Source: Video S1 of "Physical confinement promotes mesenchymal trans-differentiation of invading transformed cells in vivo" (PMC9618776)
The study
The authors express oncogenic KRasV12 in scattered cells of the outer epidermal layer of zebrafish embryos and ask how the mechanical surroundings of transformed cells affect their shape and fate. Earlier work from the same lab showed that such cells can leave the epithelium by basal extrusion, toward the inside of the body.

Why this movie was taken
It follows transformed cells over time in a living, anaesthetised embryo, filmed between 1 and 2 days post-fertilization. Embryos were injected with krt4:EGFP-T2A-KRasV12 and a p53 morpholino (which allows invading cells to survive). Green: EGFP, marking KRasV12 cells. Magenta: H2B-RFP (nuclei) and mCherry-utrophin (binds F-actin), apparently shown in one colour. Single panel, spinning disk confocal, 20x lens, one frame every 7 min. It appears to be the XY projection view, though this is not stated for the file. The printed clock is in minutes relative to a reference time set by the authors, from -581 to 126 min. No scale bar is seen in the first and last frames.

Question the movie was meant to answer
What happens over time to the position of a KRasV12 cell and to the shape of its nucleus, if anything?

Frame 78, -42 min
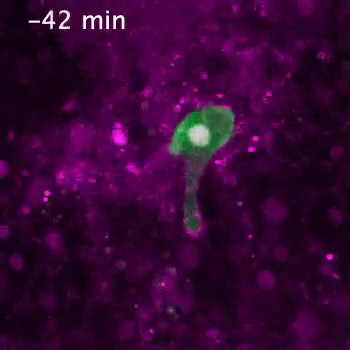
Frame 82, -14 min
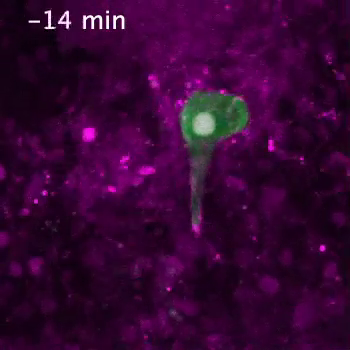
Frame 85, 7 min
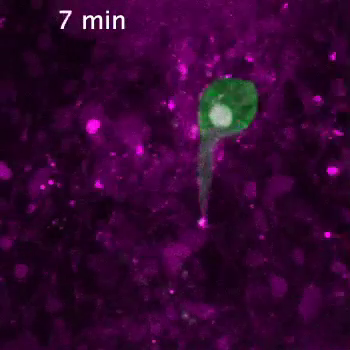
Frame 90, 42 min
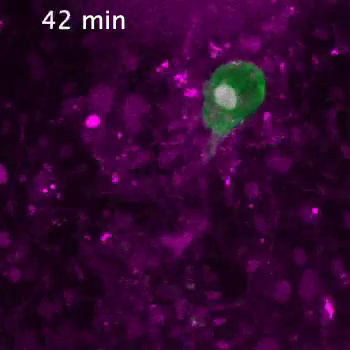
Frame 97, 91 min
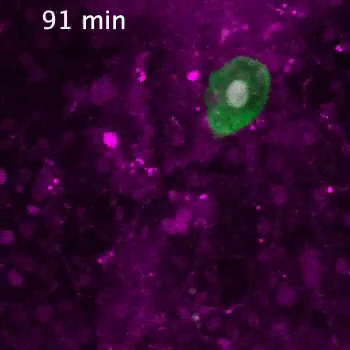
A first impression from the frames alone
Tail release leaves an EGFP- and utrophin-positive remnant, and the first clear nuclear deformation follows; this may be the last epithelial attachment pinching off. Seen: the tail tapers to a fixed tip with a compact utrophin spot. By 21 min the tail has shortened and the spot stays behind, joined by at most a faint thread, then fades. The nucleus, nearly round until then, is angular and clearly longer than wide by 35 to 42 min. Established: in basal extrusion, KRasV12 cells can lose apical membrane by constriction. Inference: the notes read the tip as a migratory rear anchor, but it could be the last apical attachment, with the remnant the shed apical piece. If so, extrusion finishes near the authors' time zero and the nucleus deforms once the cell is free beneath the sheet. Alternatives are a retraction fibre or migrasome-like remnant, and nuclear tilt after recoil.

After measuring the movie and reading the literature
Actin-lined patch closes before transformed cell's tail releases
In the one transformed fish-skin cell followed to the end, an actin-lined lobe joined to the cell by a long tail shrank to a dot near the authors' time of extrusion, then the tail let go and left a tiny fading speck behind.

The test that would settle this finding is missing. No view shows the depth of the tail tip, no apical marker is present, and one of the two transformed cells in the only movie reaches release. What follows is one event.

Seen: the tip stays fixed while the EGFP tail draws away, by 13 px at 0 min and 66 px at 42 min. The spot carries both colours at 0 min (red 232 against 78, green 68 against 2) and is gone by 42 min. A faint red thread joins it to the tail at 14-35 min.

The tip is the end of a longer process. From about -175 min the cell is a nucleated body joined by a neck to a round EGFP lobe. The lobe empties while its utrophin outline narrows from about 23 um to 5 um and then to a dot, at 0.20 um/min, with a fitted end at +9 min. The authors define the clock as time after basal extrusion. Enrichment over background at the lobe edge reaches 2.8 while the body edge stays below 1.2, though in absolute red the body edge is brighter until about frame 77.

Inferred: this is the last apical patch being closed and cut. The same lab showed an actin ring pinching off the apex, and the paper's graphical abstract draws a tethered body and apical lobe. I put it at about 0.5.

Several results count against it. The lobe first appears partly outside the old cell outline, beyond an actin border. The published XZ views are flat at 0 and 63 min. No signal rises over the body after release. The outline cannot be told from lobe cortex. The second, weaker cell forms a lobe and neck too, but no closing outline or release is seen before it breaks up at frames 53-54. A shrinking, actin-lined migratory rear remains possible, at about 0.3.

The nuclear half is weaker. Elongation at 35-42 min exceeds all 82 earlier frame pairs (1.38 against 1.28), so something brief happened, but it reverses at 49 min. The authors' curve for this cell stays within its earlier range then and falls sharply only after about 100 min. Release does not start a lasting deformation, and tilt cannot be excluded.

Pinching of the apex and the idea of a tether are both in print. What is left as new is narrow: the closure time course, the 65 um separation and the tiny short-lived remnant in one cell. Neuronal apical abscission is a similar geometry elsewhere.

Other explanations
1. Rear lobe or uropod with cortical F-actin, shrinking and retracting from a fixed adhesion, about 0.3. For: lobe partly outside the old outline, its content drains into the body, outline and lobe edge coincide, and the second cell makes the same shape without a closing outline. Against: closure falls at the authors' extrusion time, and lobe-edge enrichment rises as it shrinks.
2. Retraction fibre or migrasome-like remnant, about 0.1. For: thin thread, small terminal body, short life. Against: it arises from a closing outline about 20 um wide. It could still describe the last speck under either model.
3. Debris or unrelated actin punctum, under 0.05. Against: continuous with the tail for several frames and EGFP-positive. The remaining probability is unassigned.
4. For the nucleus at 35-42 min: a brief real shape change or tilt. Pure noise is less likely (above all 82 earlier pairs), but tilt cannot be tested without z. For frames 99-102: deformation, breakdown or failed segmentation; not resolved (area falls to 74-228 px2).

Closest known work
Nearest: PMC8664939 (passages opened), KRasV12 basal extrusion in zebrafish periderm. Same: contracting actin ring, apex clipped off, E-cadherin at an apical point. Differs: there the entire apical membrane is pinched off with the nucleus beneath the ring; here the nucleus is about 65 um away in XY, most lobe EGFP drains back, and only a speck is left.
PMC9618776 (source, opened): same cell and a cartoon of the tether.
PMC5653239 (passages opened): apical abscission of newborn neurons, withdrawing process and abscised particle.
PMC6224566 (passages opened): vSrc cells split by a junctional ring; the larger apical part keeps the nucleus.
PMC11473597 and PMC9023195 (abstracts only): migrasomes.
LEFT AS NEW: the time course of closure in one cell, the long lateral tether, and the small size and short life of the remnant.

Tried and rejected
My first version said the movie holds one such event; the second cell was then measured and shares the lobe-neck shape but not closure or release. Its lobe area falls from about 1159 to 744 px2 (frames 45-50) with no outline narrowing to a dot in its red profile; this tracking is rough, as the region touches its neighbour. I also first gave the tethered shape as undrawn in the source; fx1 draws it.
Splice or duplicate frames: none. Drift as cause of the gap: no, spot fixed while the tail moves 50-70 px. Lasting nuclear step at release: no, recovers at frame 91. Red over the body as a sign of being under a sheet: no rise after release. Body edge as a comparison for lobe actin: enriched only relative to background; absolute red does not favour the lobe until about frame 78. Segmentation in frames 99-102 unreliable. First run failed on a missing module.

